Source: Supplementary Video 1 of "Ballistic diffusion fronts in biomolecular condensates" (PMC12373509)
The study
The authors build synthetic, cell-free condensates from long single-stranded DNA and study how short DNA strands are transported into them. The core polymer, p(A20-m)n, carries repeated "m" barcodes; a thin, permeable shell of p(T20-k)n carries "k" barcodes. A short complementary strand, the "invader" (m*), binds the m barcodes in the core.

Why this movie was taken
It is the basic description of invader uptake by one condensate. Green is the invader, m*-Atto488; blue is the shell label, k*-Atto647. The core polymer appears to be unlabelled. Conditions are probably those of the matching figure (2 µM invader, 50 mM MgCl2). Top: a fixed cartoon. Bottom left: confocal time series of a central plane, refocused by hand, with a red line along a radius. Bottom right: a kymograph along the radius (position ΔX in µm against time in min), with a red vertical line at the current time. The printed clock runs from 00:00:00 to 00:50:00 (50 min). Scale bar 10 µm.

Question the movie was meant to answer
How do the distribution of the invader and the size of the condensate change over time, if at all?

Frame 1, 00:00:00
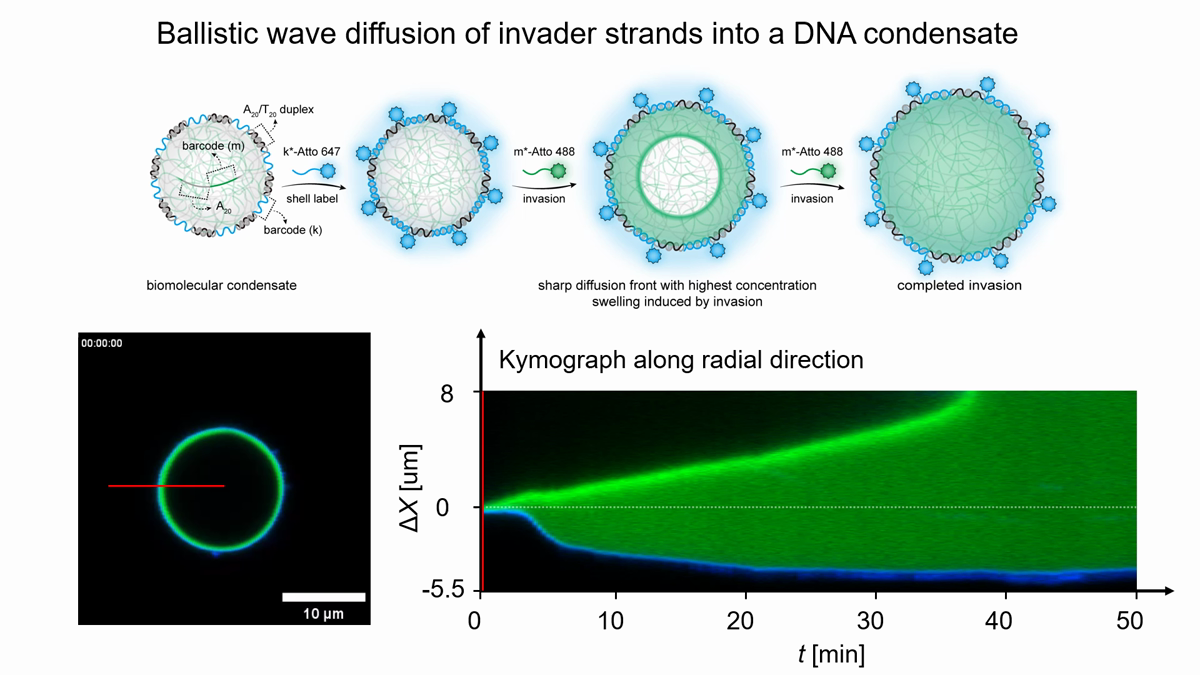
This is a cell-free condensate: long single-stranded DNA chains, p(A20-m)n, packed into a dense droplet, probably held together by magnesium-dependent, reversible contacts between chains. Around it, the T20 segments of p(T20-k)n pair with A20 at the surface, forming a thin shell that short strands can cross. The m barcodes in the core are fixed binding sites. An m* invader that diffuses in can hybridize with one, and at this length the duplex is probably long-lived. The experiment therefore tests transport coupled to capture: whether strands spread as a smooth gradient, or fill the sites layer by layer behind a sharp front. It also tests the material's response, since turning flexible single strands into stiffer, more charged duplexes could loosen the network and swell it.

At time zero, uptake has just begun. The condensate is round and about 15 µm across, outlined by k*-Atto647. Invader already forms a thin, bright rim just inside that label, so some has probably crossed the shell and bound the outermost core barcodes. The interior is dark in the invader channel, but the unlabelled core polymer should fill it. The surrounding solution also looks dark, suggesting that binding concentrates invader at the rim far above its level in the bath.

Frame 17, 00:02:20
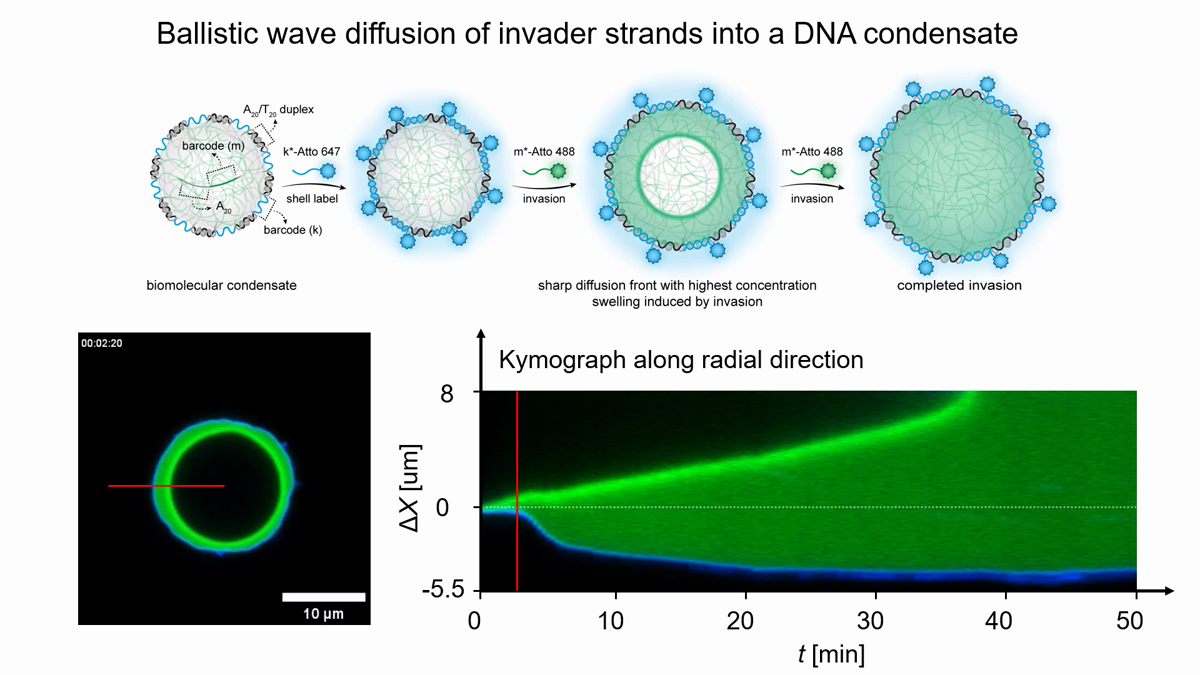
The condensate is now taking up invader as a growing layer, and that layer has begun to swell. The thin m*-Atto488 rim has thickened into a band while the core inside stays dark up to a fairly abrupt edge. This favours capture at the front, with m barcodes binding strands before they can spread deeper, over a smooth gradient. The front has advanced inward by less than about 1 µm.

Over the same minutes the k*-Atto647 shell moves outward, gradually and unevenly: the condensate widens from about 15 to nearly 17 µm, bulging most on the side crossed by the radial line. The outline becomes slightly wavy, as if local swelling were pushing on the shell. New duplexes probably stiffen the chains and weaken their contacts, drawing in water. Uneven shell permeability or mechanics could explain the bulge. On that side the invader is brightest at the inner edge, perhaps because swelling dilutes the bound strands behind it.

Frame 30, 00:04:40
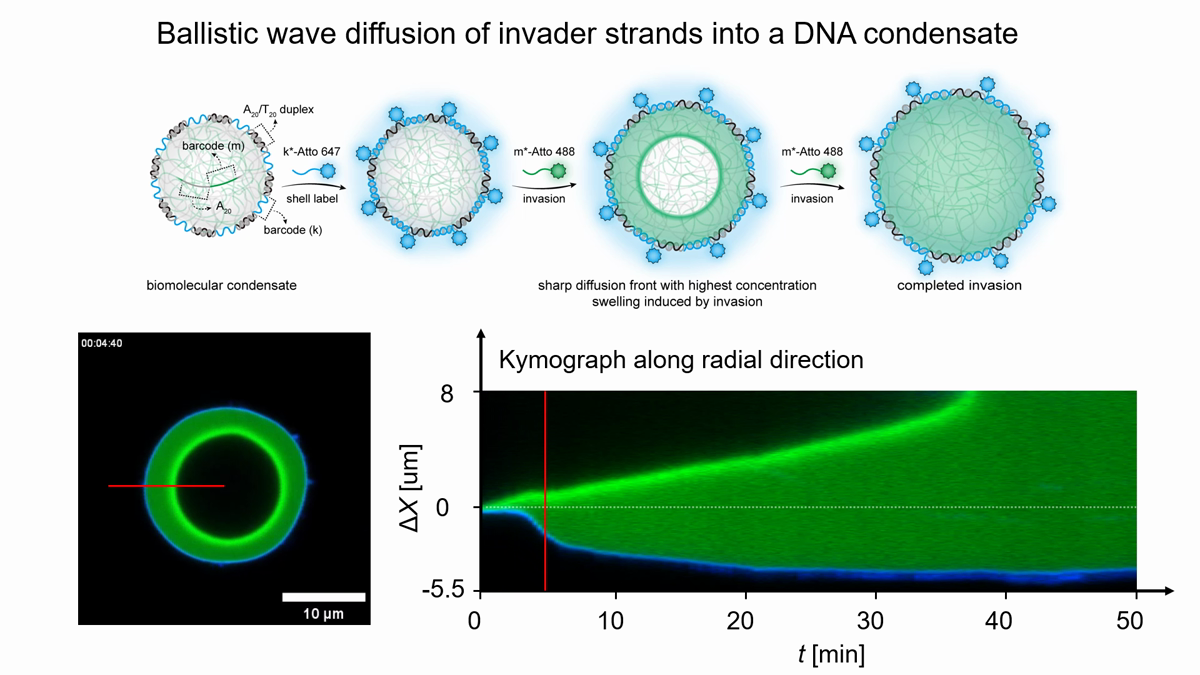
The invaded layer now swells quickly around the whole condensate, while the front keeps moving inward at its earlier modest pace. The side crossed by the radial line leads and the other sides follow about a minute behind; the lower edge toward the opposite side stays flattened until about 00:04:00 and is nearly round by 00:04:40, so the earlier bulge was largely a difference in timing. The condensate widens from about 17 to 19–20 µm, but the front advances only about 0.3 µm. Growth therefore comes mainly from the layer already invaded, while the uninvaded core probably stays compact.

The m*-Atto488 signal separates into a narrow bright ring at the front and a dimmer, nearly even layer behind it. Strands probably bind first in the dense polymer, then the new duplexes loosen it and water dilutes chains and invader together; loss of bound strands is an alternative. The invaded polymer goes from about two to about four times its original volume without the front speeding up, so expansion trails binding, as if the network needs enough duplexes, or time, to relax. The k*-Atto647 shell remains continuous and grows smoother, as if its slack were being stretched out.

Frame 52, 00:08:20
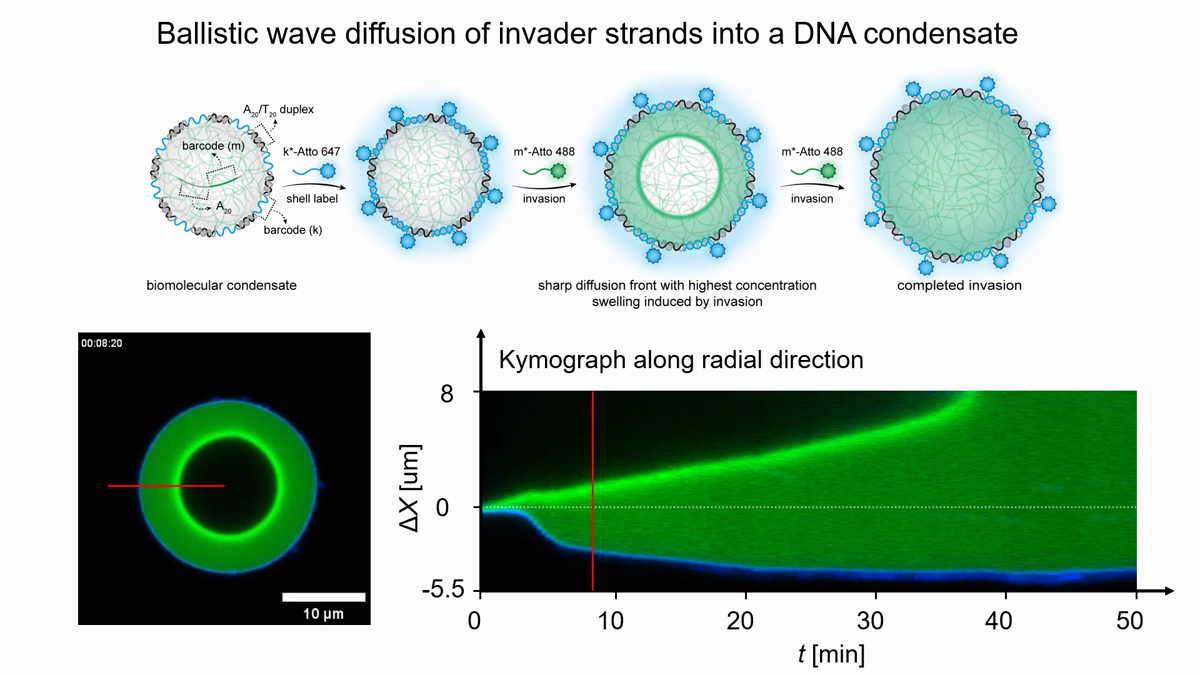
The condensate moves from its swelling burst into slower growth that accompanies the advancing front. It widens from 19–20 to about 21–21.5 µm, fastest until roughly 00:06:00 and more gently afterwards. The first invaded layer has probably nearly finished relaxing, so further growth depends increasingly on freshly hybridized polymer loosening behind the front.

The m*-Atto488 ring closes in evenly from all sides by about half a micrometre, leaving a round, dark core. It stays narrow and bright although the layer outside it thickens, so strands still seem to be captured in dense polymer before that polymer swells. The front shows no clear slowing despite the longer path, suggesting that invaders cross the loosened layer easily because its barcodes are largely occupied. Binding or network opening at the front may set the pace, but this interval is too short to exclude limited supply through the shell.

The k*-Atto647 shell stays continuous, and its remaining flattened, wrinkled side rounds out, consistent with swelling pressure becoming more even.

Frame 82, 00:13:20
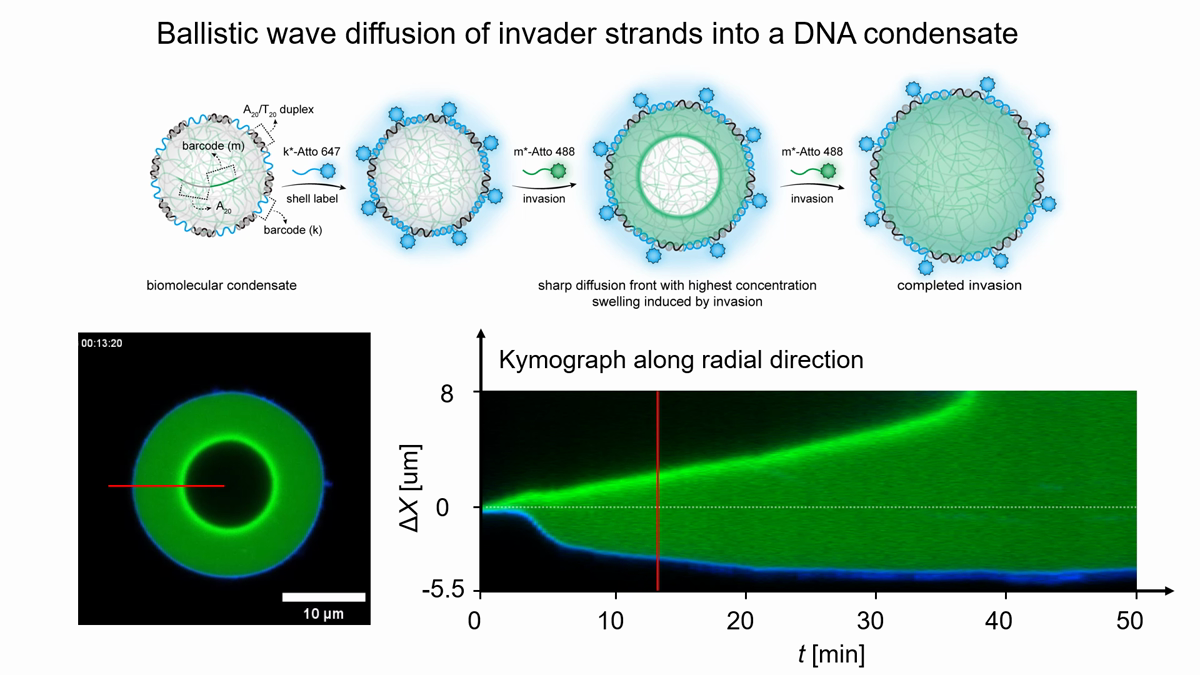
The condensate has settled into steady invasion, with the front consuming dense core at an almost constant pace while the polymer behind it swells. The bright m\*-Atto488 ring closes in evenly by about 0.6 µm, roughly 0.12 µm per minute and close to the previous rate, although the invaded layer thickens from about 4.5 to 6 µm. In a sphere at this stage, diffusion across that layer alone would also give a nearly constant pace. But it should have driven the front two to three times faster when the layer was only about 1 µm thick, and no such fast phase appeared, so the layer is probably not the only brake. A purely shell-limited supply should speed the front up, because there is less core surface to fill. A rate set partly at the front, by binding or network opening, or by several resistances in series, therefore looks more likely but is not proven.

The whole condensate widens gradually from about 21.5 to 23 µm. Assuming a spherical, unswollen core, invaded polymer occupies about five times its original volume at both times, so swelling now tracks conversion. The layer stays evenly labelled, suggesting nearly uniform barcode occupancy, and the k\*-Atto647 shell stretches without visible rupture.

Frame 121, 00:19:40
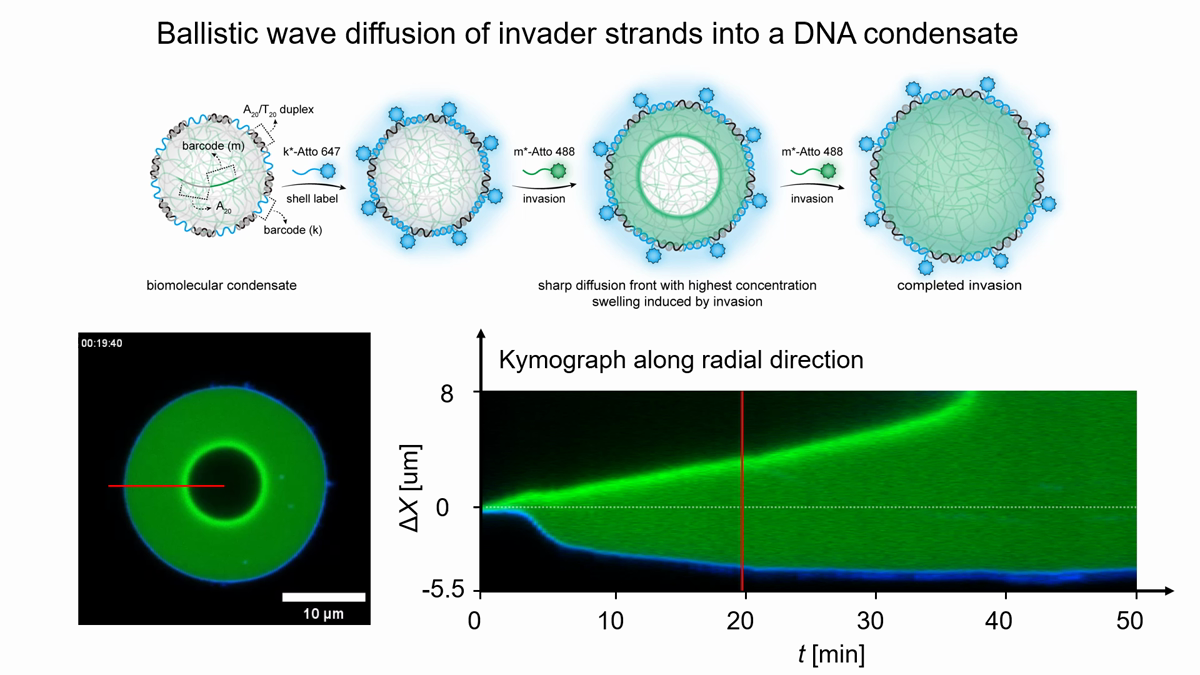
The condensate stays in steady invasion, but its intake of strands is falling because less core surface remains. The m\*-Atto488 ring closes in by another 0.8–0.9 µm, about 0.13 µm per minute, so its pace has risen only slightly. With the core shrinking, that converts roughly 20% less core volume per minute than in the previous interval. A fixed supply through the shell would have made the front accelerate by about a third, so the shell is unlikely to be the sole limit, though it may contribute.

The condensate widens gradually from about 23 to just over 24 µm, and invaded polymer remains about five times its original volume, so swelling still follows hybridization.

A few k\*-Atto647 specks appear within the invaded layer, perhaps shell-polymer clusters reaching the focal plane; the shell itself remains continuous.

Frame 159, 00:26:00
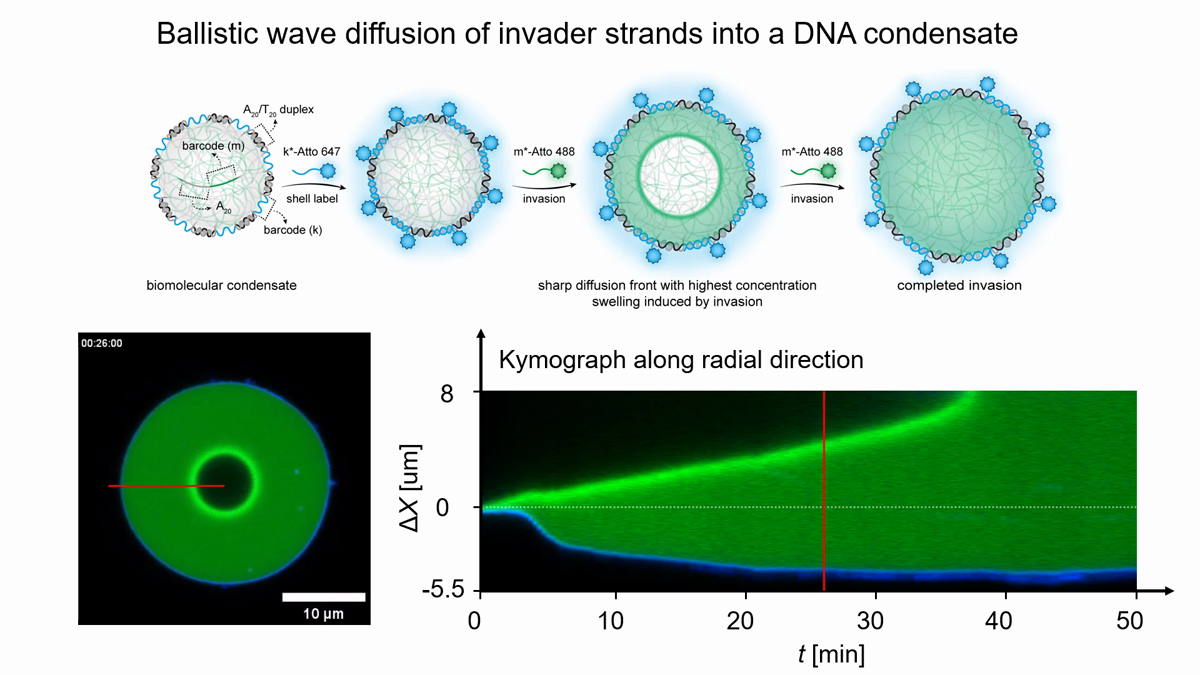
The condensate is nearing the end of its invasion: the dense core still yields from the outside in, but it now has little material left to convert. The m\*-Atto488 ring closes in by about 1.0 µm, or roughly 0.16 µm per minute, so the front is gathering speed by about a quarter. If the core has stayed unswollen, about 90% of the original polymer is now invaded, up from nearly 80%. A constant local rate predicts no acceleration, and a purely shell-limited supply predicts far more. The gentle speed-up fits better with strands converging on a shrinking core through several resistances, such as the swollen layer together with the shell or the surrounding solution.

The condensate widens only from just over 24 to about 25 µm, and invaded polymer again occupies about five times its original volume. Swelling is thus slowing mainly because the smaller front converts less polymer. Older layers hardly dim further, suggesting that they have reached a swelling equilibrium and keep their bound strands. A faint invader signal has built up in the core, rising to roughly a quarter of the layer's brightness. It may be light from the bright polymer above and below the narrowing core, or a few strands running ahead; the frames cannot separate these.

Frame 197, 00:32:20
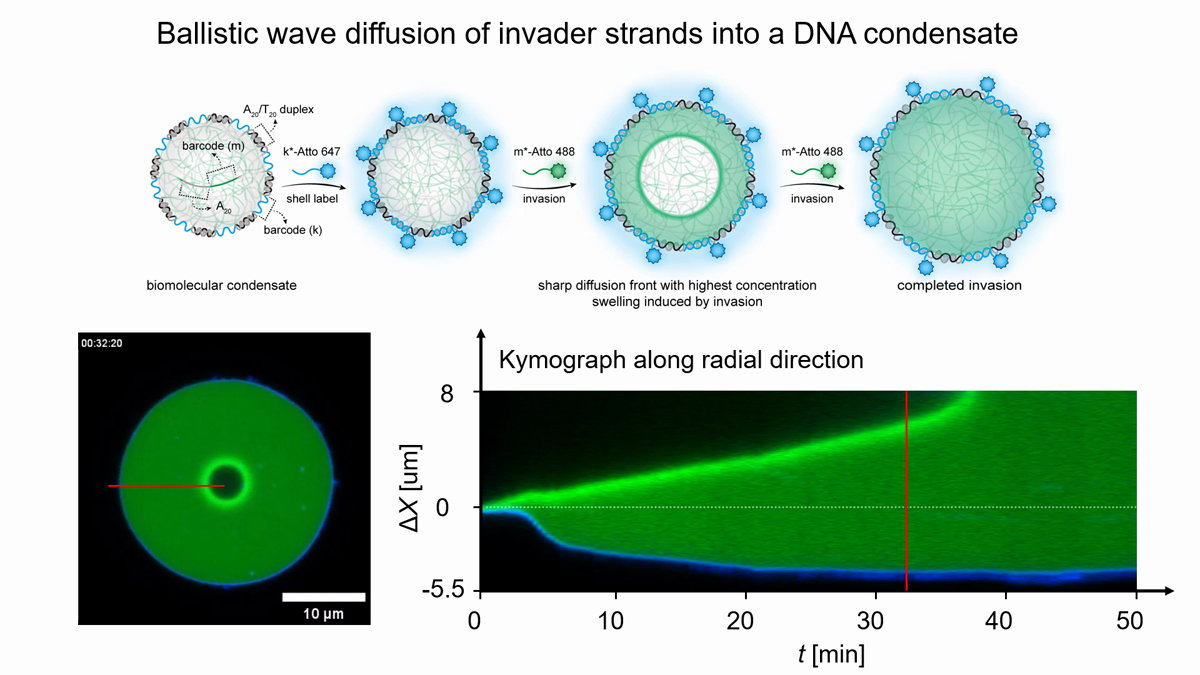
The condensate is converting its last dense core, and the front has clearly sped up further. The m\*-Atto488 ring closes in by about 1.3 µm, or roughly 0.2 µm per minute, against about 0.16 before. A fixed local binding rate would not by itself accelerate, whereas diffusion through the swollen layer should, because strands converge on a shrinking surface with fewer barcodes to fill. The modest speed-up fits that better than a purely shell-limited supply, which would predict a steeper rise. It is not decisive, since a focal plane missing the core's exact center would also make its cross-section shrink faster.

Assuming the core stayed unswollen, about 95% of the original polymer is now invaded. The condensate therefore widens by only about half a micrometre, to roughly 25.5 µm, again consistent with fivefold swelling of converted polymer. The ring remains bright while the layer outside it stays even, so dense binding still precedes dilution by swelling. The k\*-Atto647 shell remains continuous.

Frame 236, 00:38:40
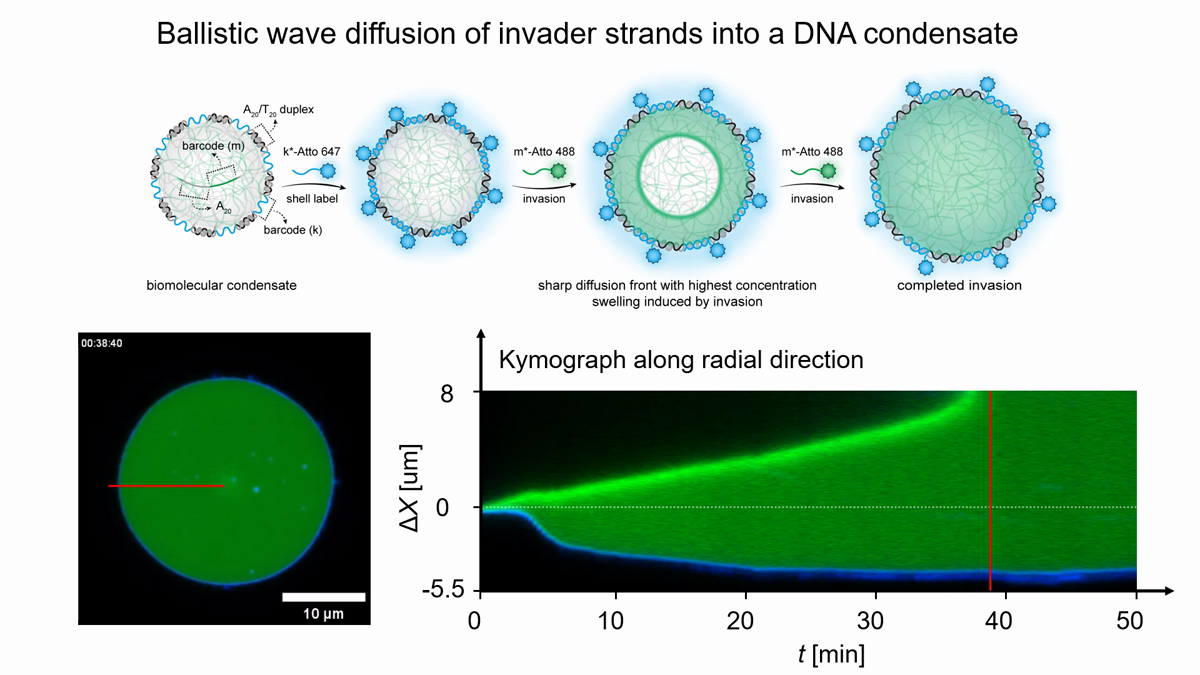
The condensate has completed its invasion: the last dense core fills, loosens and merges with the swollen polymer around it. The m\*-Atto488 ring closes from about 2.5 µm radius, at roughly 0.3 µm per minute until 00:36:00 and much faster afterwards, and becomes a bright central spot by about 00:37:20. Strands converging on a vanishing sphere should accelerate this way, whereas a constant front-limited rate should not, although an off-center focal plane could exaggerate the finish.

By 00:38:40 the spot has almost faded to the level of its surroundings. This freshly filled polymer therefore probably swells and dilutes its duplexes within a minute or two, leaving nearly uniform occupancy. k\*-Atto647 specks, probably trapped shell-polymer clusters, report that swelling: as the ring collapses, those 2–3 µm from the center move outward by about 1.7 µm, while those 8–9 µm out move only 0.3–0.4 µm. Displacement that fades with distance is what polymer expanding at the center should produce as it pushes older layers outward.

The last few percent of polymer adds little volume, so the condensate stays about 25.5–26 µm wide, with its shell continuous.

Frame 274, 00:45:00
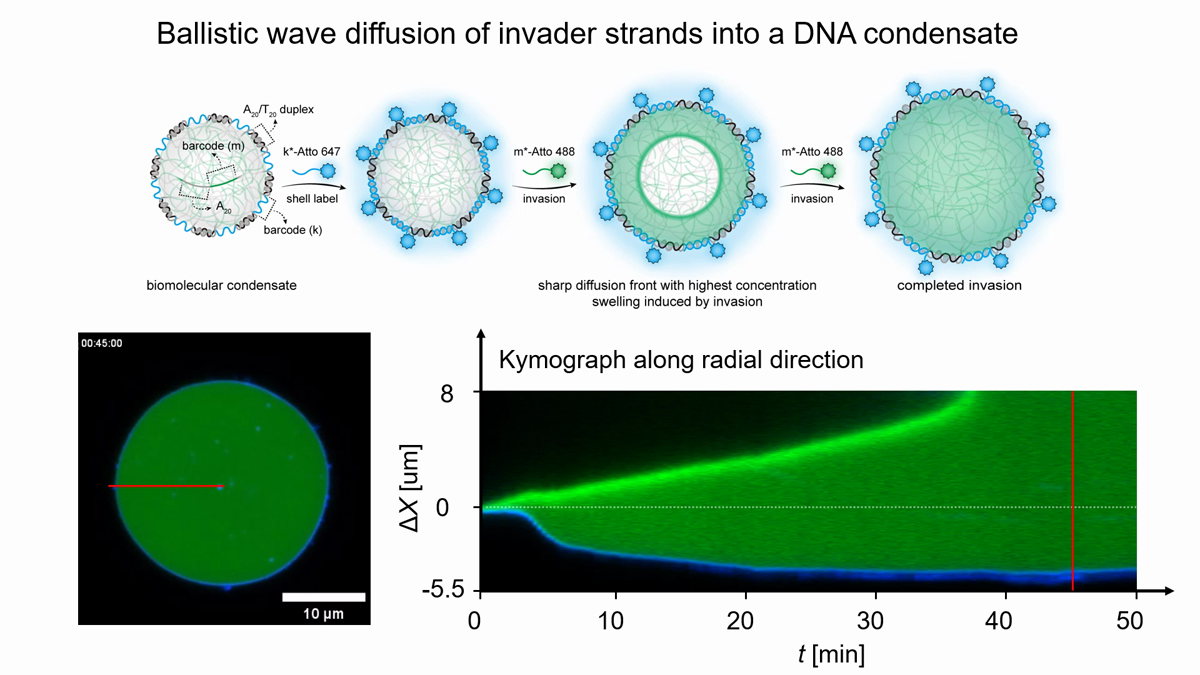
The condensate has reached a plateau: its core barcodes are probably nearly all occupied, and swelling has stopped along with invasion. The last trace of the central m\*-Atto488 spot fades into its surroundings within the first minute or so, and the label then stays even from shell to center. Polymer filled 40 minutes ago now matches polymer filled only minutes ago. That argues against slow strand loss or bleaching as the cause of the earlier dimming behind the front, and supports dilution by swelling to a common equilibrium.

The width holds at about 25.5–26 µm, roughly five times the starting volume if spherical, as the earlier layer estimates predicted. The swollen polymer does not disperse, so remaining chain contacts, entanglement or the continuous k\*-Atto647 shell probably hold it together; this movie cannot separate them.

The k\*-Atto647 specks stop drifting outward at first, as expected once the last dense core has expanded. From about 00:41 they come and go with refocusing, so they say little about later motion.

